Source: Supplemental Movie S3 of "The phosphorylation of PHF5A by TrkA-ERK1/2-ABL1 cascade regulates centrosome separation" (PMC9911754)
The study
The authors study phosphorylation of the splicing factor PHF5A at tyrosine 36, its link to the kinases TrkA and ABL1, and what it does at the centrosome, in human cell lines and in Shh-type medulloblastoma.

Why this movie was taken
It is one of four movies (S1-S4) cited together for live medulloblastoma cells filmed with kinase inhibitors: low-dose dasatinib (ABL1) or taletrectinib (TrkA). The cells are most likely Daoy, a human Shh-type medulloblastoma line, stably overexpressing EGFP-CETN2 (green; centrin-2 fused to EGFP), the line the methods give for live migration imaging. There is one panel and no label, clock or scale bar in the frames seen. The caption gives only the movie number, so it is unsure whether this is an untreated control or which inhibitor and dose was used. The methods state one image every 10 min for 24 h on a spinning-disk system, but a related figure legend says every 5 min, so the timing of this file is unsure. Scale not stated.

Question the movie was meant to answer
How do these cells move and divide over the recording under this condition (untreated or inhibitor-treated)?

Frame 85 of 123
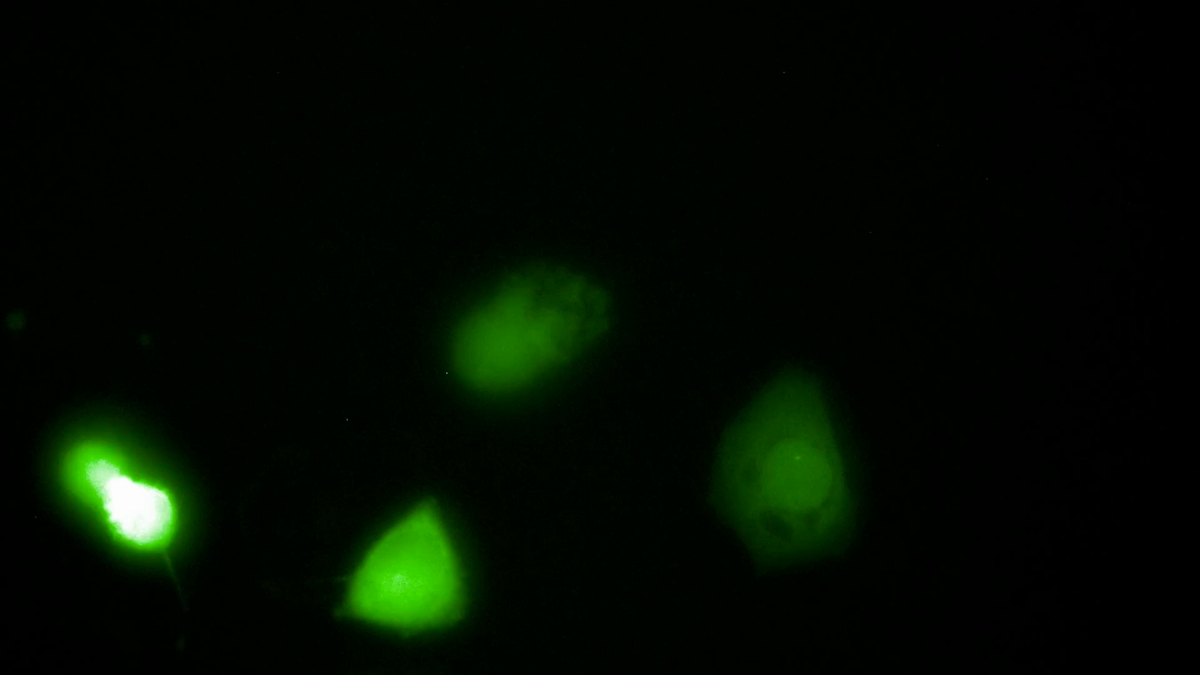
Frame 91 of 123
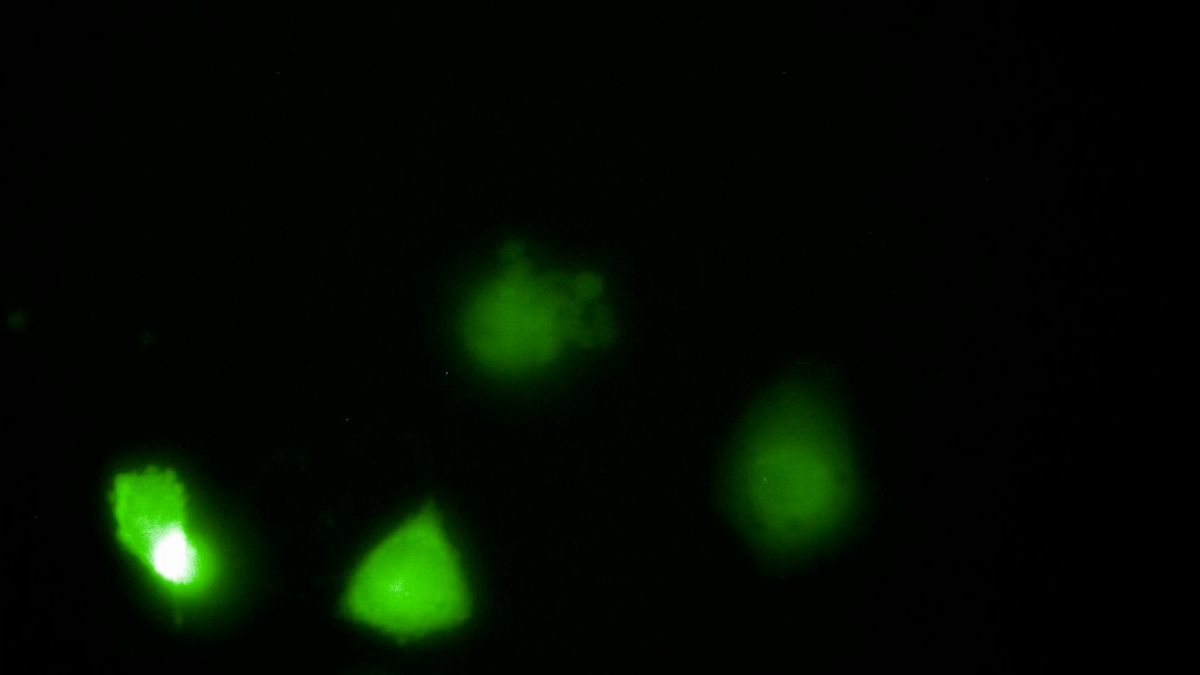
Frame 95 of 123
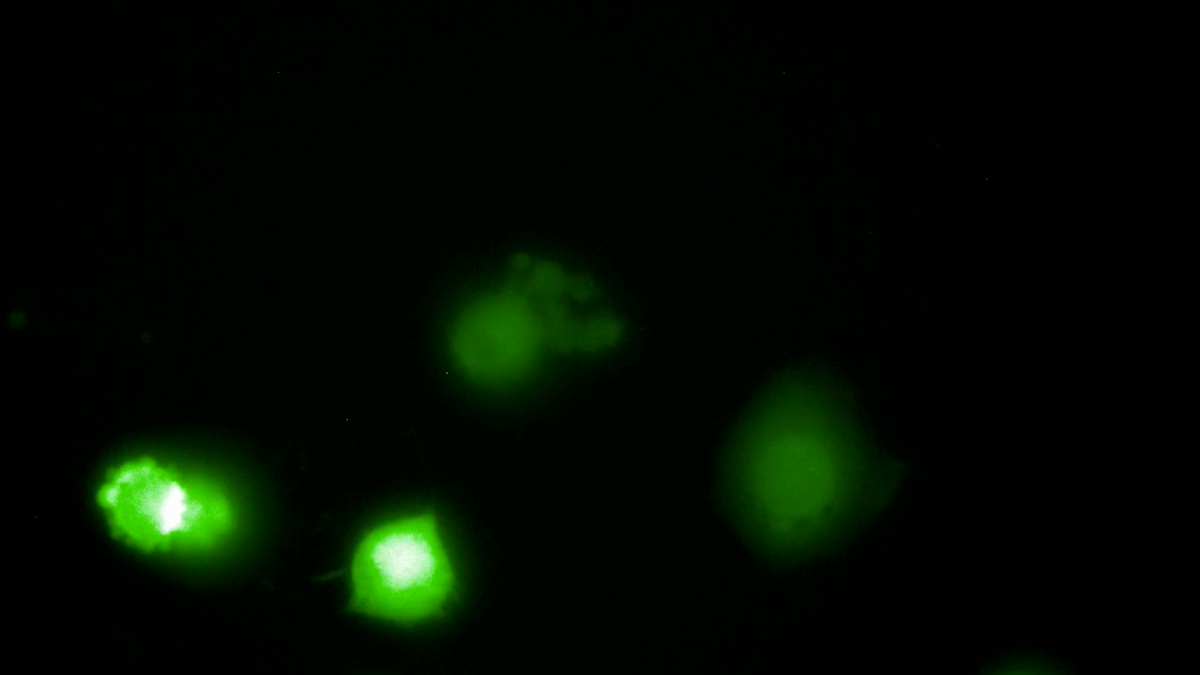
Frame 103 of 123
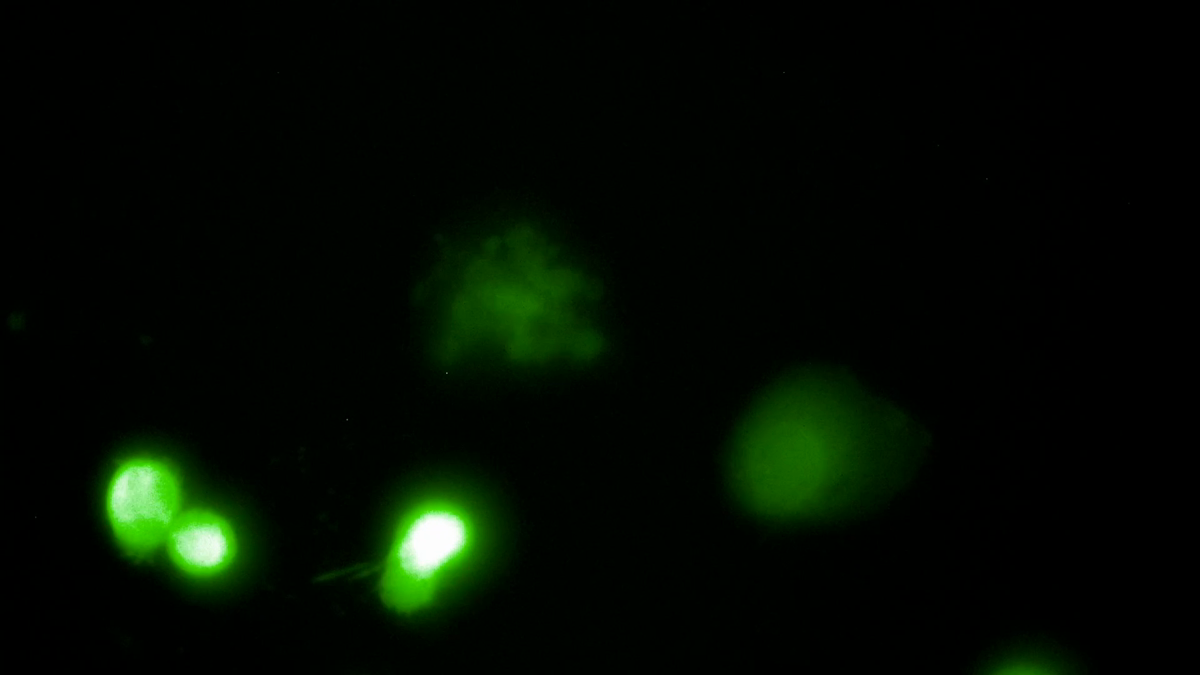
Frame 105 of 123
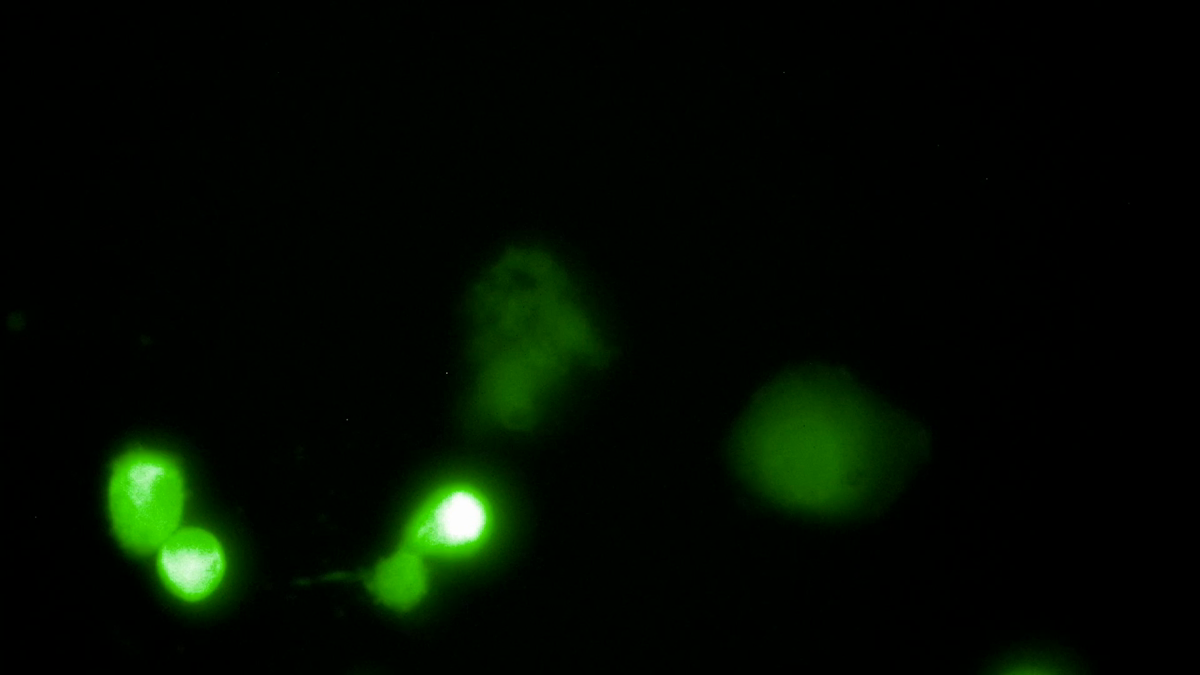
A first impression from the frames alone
Daughters spread, then re-round, bleb and pile up for hours before respreading. Seen: two pointed, spread daughters at 77 become bright spheres by 81, make one sphere-like outline at 88, show beaded margins at 91-98, separate by 102 and flatten by 109. Established: daughters normally leave mitotic rounding and re-adhere without a second long rounded phase. Inference: adhesion signalling or cortical relaxation starts, then fails, after the long mitosis. Reduced ABL1-linked adhesion signalling is one possible cause, as is light damage; treatment is unknown.

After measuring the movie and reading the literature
Newborn cancer cells flatten, re-round, then flatten again
After dividing, one pair of drug-treated medulloblastoma cells briefly flattened, balled up again, slid over each other and only later flattened for good, but 3 of 4 followed divisions in the untreated movie show a shorter version, so whether the drug prolongs it is untested.

First, what could not be tested: there is one clean division in this movie, no matched light control, no adhesion or DNA marker, and no proof that the paper's files share one frame interval. No drug effect can be claimed.

When an attached cell divides it rounds up, splits, and the daughters normally settle back onto the dish. Here, in Daoy cells that the legends place in 25 nM dasatinib, one pair does not settle at the first try. By frame 76 both daughters are flat and pointed; by 79-81 they are two bright balls. One then blurs upward while the other stays sharp (85-87), and at 88 they make a single bright disc. From 91 a beaded-edged daughter lies beside a bright one; by 102 they are apart, and from 108 they flatten as a touching pair.

The numbers agree. Saturated area falls from about 3,400 pixels in metaphase to zero at 75-78, climbs to 3,777 at 88, and is gone by 108. The footprint rises to 1.29 of its metaphase size, falls to 1.04, and ends at 1.73. Every fifth frame is a repeat, so the second round phase is about 22 real time points: 3.7 h at 10 min, half that at 5 min. The single disc is best read as two stacked daughters.

The first reader took a second rounded phase to be abnormal. The DMSO movie says otherwise: 3 of 4 followed divisions spread, pull back into balls and spread again, and one of these also stacks its daughters at 223-225. The fourth does not clearly re-compact. In 5 nM dasatinib, 1 of 2 divisions re-compacts mildly.

What may differ is duration: about 22 time points in S3 against about 4-11 in the control pairs, one timed by eye. Mitosis before it was also about twice as long. Depth of retraction does not clearly differ: the cleaner footprint measure gives 1.04 in S3, but 1.09 and 0.91 in two DMSO pairs, the last affected by clipping. A second S3 cell and a taletrectinib cell also stay compact for long, but neither is a clean division.

The cause is untested. Weakened re-adhesion through Src or ABL1, long mitosis and light damage all remain open; the nearest paper opened concerns FAK-Src control of abscission in fibroblasts (PMC5058720). The source paper does not score daughter spreading. Verdict: the sequence is real in one pair, it is not absent from untreated cells, and a drug-prolonged version is only a possibility.

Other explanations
(1) Dasatinib 25 nM prolongs the normal re-compaction by weakening re-adhesion: about 20%. For: dose in the legends; S3 is the longest clean pair (n = 1). Against: no matched sample, 1 of 2 pairs at 5 nM shows nothing, no adhesion reporter, interval may differ between files. It need not act through ABL1, since dasatinib also blocks Src kinases (established knowledge). Greater depth is not supported: G>70 minima are 1.04 in S3, 1.09 DMSO right and 1.12 at 5 nM, and DMSO top-middle falls to 0.91 later as it dims or is clipped. (2) Long mitosis or light damage leaves weak daughters: about 20%, overlapping with the others. For: mitosis about twice as long as in two DMSO mothers; the S4 cell, with an even longer rounded phase, is also slow; another S3 cell blebs for most of the movie. Against: no light-dose control; the daughters recover. (3) Furrow regression at 88 with re-separation: about 10%. For: single outline; touching cells with a fading boundary by 123. Against: one daughter rises out of focus at 85-87, two bodies return at 91, and stacking occurs in DMSO. (4) Focus or display artefact only: under 5%; focus explains frame 88, but silhouette, solidity and footprint all change.

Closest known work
Nearest opened: PMC5058720 (passages): FAK or Src inhibitors change PLK1/CEP55 at the midbody, and a FAK-inhibited BJ fibroblast keeps an uncut bridge. Same: adhesion-linked Src signalling at the end of division. Differs: fibroblasts, abscission rather than daughter shape, not dasatinib. PMC9791049 (opened, passages): review of integrins in abscission, traction and cytofission; the passages read do not describe this sequence. Abstracts only: PMC10104879, mitotic cells cannot reinforce new integrin binding, so do not spread; PMC4949487, mitotic focal adhesions shape the furrow; PMC4157868, dasatinib alters leukaemia-cell binding to fibronectin. Left as new: only a description of the spread, re-round, stack, re-spread order in Daoy daughters; six searches found no paper scoring it, which is not proof that none exists.

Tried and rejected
Absence in controls: rejected (3 of 4 DMSO). Deeper retraction in S3: not supported by G>70 (1.04 against 1.09 and 0.91 in DMSO); G>40 favours it (about 1.07 against about 1.5) but those crops hold neighbours and halos. Frame splicing: only regular duplicates. Saturation alone: rejected, footprint and solidity change too. Focus alone: explains frame 88 only. Second S3 event: two unequal compact bodies by 105 that do not spread by 123, no clean division. S4 cell: bright to about 134, division uncertain. Could not be run: matched light dose, many divisions per dose, z-stack, DNA, adhesion or myosin marker, confirmed interval. Not measured: the third DMSO pair was timed by eye. Area limits: DMSO top-middle is clipped by the frame edge and its area drops to 0.91; 1.76 in DMSO right at 113 includes a neighbour; late S2 b values (0.54-0.62) are a segmentation split.

